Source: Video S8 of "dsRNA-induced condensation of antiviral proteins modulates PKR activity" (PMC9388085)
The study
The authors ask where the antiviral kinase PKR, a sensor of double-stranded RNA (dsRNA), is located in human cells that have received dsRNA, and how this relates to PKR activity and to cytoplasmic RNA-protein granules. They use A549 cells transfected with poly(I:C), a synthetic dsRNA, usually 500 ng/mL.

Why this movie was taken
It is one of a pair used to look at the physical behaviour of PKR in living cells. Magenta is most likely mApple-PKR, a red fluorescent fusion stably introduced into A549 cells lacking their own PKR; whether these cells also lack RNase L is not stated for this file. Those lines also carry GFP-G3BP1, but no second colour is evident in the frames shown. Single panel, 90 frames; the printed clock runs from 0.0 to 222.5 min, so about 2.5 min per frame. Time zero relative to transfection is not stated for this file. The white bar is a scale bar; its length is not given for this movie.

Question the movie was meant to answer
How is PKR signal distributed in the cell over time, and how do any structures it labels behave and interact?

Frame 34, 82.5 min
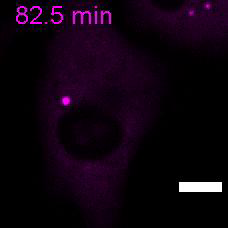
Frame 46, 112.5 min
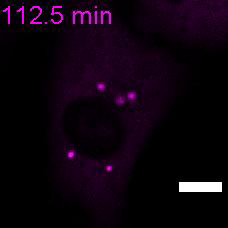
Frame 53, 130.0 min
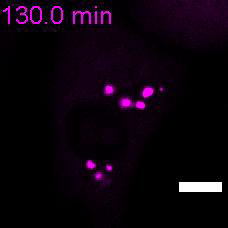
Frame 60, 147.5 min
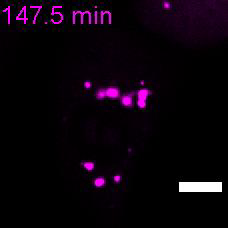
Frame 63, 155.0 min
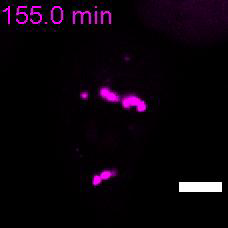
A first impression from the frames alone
Assemblies brighten almost together in a late burst, long after the first focus. PKR accumulation is episodic: one focus at 67.5 min, about five by 90 min, a plateau to about 112.5 min, then a burst at 115-130 min. In the burst existing foci brighten, new ones appear, and the diffuse pool falls by about two-fifths (earlier note). Even the first focus, which had faded to about half, recovers. Brightening on opposite sides of the nucleus points to a cell-wide switch rather than local growth. Possible causes are a second wave of dsRNA reaching the cytosol, a rise in PKR self-association (for example after autophosphorylation), or accumulation of another binding partner. Earlier work says kinase activity is not needed for clustering, so dsRNA supply is the first suspect. A refocus could brighten the foci but would not by itself explain the dimming cytoplasm.

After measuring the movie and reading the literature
Some old PKR foci regrow in one cell
In one dsRNA-treated cell, two older clusters of the virus sensor PKR, on opposite sides of the nucleus, began growing again within minutes of each other while new clusters appeared and the free PKR in that cell drained away.

The cause of this event cannot be tested in the movie: dsRNA, membrane damage and PKR activity are not imaged, and there is no z-stack. The one comparison available, a second focus appearing in another cell, went against a general effect: in 0 of 2 such movies did the first focus brighten. What follows is one cell.

PKR gathers into foci when poly(I:C) reaches the cytosol. Here the first appears at 67.5 min and five are present by 92.5 min. The summed spot signal is then nearly flat to 117.5 min, rises about fourfold and levels at 145-150 min, later than the first reader's end point.

Of the five older foci, two that stay separate clearly regrow. In an unclipped ring around each spot, the first focus rises 3.1-fold and the lower-left one, across the nucleus, 2.1-fold from 115 to 130 min; earlier five-frame rises never exceeded 1.25-fold. The first focus only regains roughly its old level, which a focal excursion could imitate; the lower-left one exceeds its own. Two upper-middle foci brighten but touch, and begin by 110-112.5 min; the lower-right one shows no clear rise. New foci appear in the same minutes, one at the cell edge going from faint to saturated in 2.5 min. So the onsets are close but not simultaneous, and not every focus responds.

Free PKR falls 38% from 115 to 130 min and about 79% by 150 min, while the neighbour stays level to 130 min. Black clipping may exaggerate this. Foci rising as the pool falls exclude bleaching or lamp drift as the main cause.

Two old foci growing on a falling pool suggests that they came to bind more PKR. A second, larger poly(I:C) release is the best guess: foci contain several dsRNA molecules and scale with dose, second rounds occur in this system, and lipoplex siRNA is released repeatedly. Stronger self-association after autophosphorylation is less likely, since kinase-dead or inhibited PKR is more enriched. Fusion of particles below resolution remains open; a visible swarm does not, because the detector recovered added specks and found no excess during 115-130 min.

The source uses this movie for fusion and fission, and none of its six main figures plots focus intensity over time; the SI was unavailable. It already discusses excess PKR-binding sites at high dsRNA. What remains new is small: regrowth of two existing foci during pool loss in one cell.

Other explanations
1. Cell-wide rise in PKR affinity for foci, about 20%. For: two old foci on opposite sides of the nucleus grow during pool loss. Against: 1 of 5 old foci does not clearly respond, onsets are staggered, and new foci arriving need more. The form 'after autophosphorylation' opposes the source: kinase-dead K296R and C16-inhibited PKR are more enriched in foci.
2. Coalescence of small dsRNA-PKR particles into old foci, about 12%. For: fusion is reported, faint specks are seen by eye after 132 min, lobes join foci. Against: specks counted per frame were 1-10 before, 1-5 at 115-130 min and 2-10 after; a spike-in recovered 18-20 of 20 added specks of amplitude 15-40, so a large visible swarm would have been found. Particles below resolution are not excluded.
3. Focal movement, about 10% as the main cause of single traces. For: the first focus fades then returns to roughly its earlier level, which a z excursion could give; no z-stack exists. The ring-to-core ratio rises as it brightens (0.31 to 0.56), but core clipping forces this, so my earlier width argument is inconclusive. Against: the lower-left focus exceeds its earlier level, and neither new foci nor the pool loss follows from refocusing.
4. Bleaching, lamp or display change, under 3%: foci rise while the pool falls; the neighbour is level.
5. New PKR expression: not the main cause, because the pool falls.

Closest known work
PMC9388085 (source, opened): nearest. Same movie; fusion and fission, second dRIF rounds, dose dependence, kinase-dead enrichment, the excess-binding-site idea. Left as new: two existing foci regrowing while the pool drains, in one cell.
PMC9086502 (opened in parts): live mRuby-PKR clusters after poly(I:C), merging and segregation, cluster number over time, about 5% of PKR in clusters, stable and mobile pools, kinase activity not needed. No second growth phase in the parts read.
PMC4482072 (opened in parts): secondary cytosolic release of lipoplex siRNA in one cell; different cargo, no sensor.
PMC9968291, PMC12217163: search entries only, not opened.

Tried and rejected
Corrections to my first version: 'all foci' narrowed to 2 of 5; the speck range corrected, and that detector had no positive control until; spot width withdrawn as evidence against a focal shift, since clipping broadens spots.
The p95 cytoplasm trace drops at 65-67.5 min because my mask switches on at frame 27; not used. Full mass balance is impossible with foci clipped at 255 and black at 0. Spread outwards from the edge focus rejected: the upper-middle pair rises first. Nuclear area fails after frame 52. The lower-right 1.95-fold window starts at a noise minimum and ends within its earlier range, so it is not counted. Early sm06 'spots' in a check are bright cytoplasm; a check corrects this. The first reader's end at 130 min rejected.

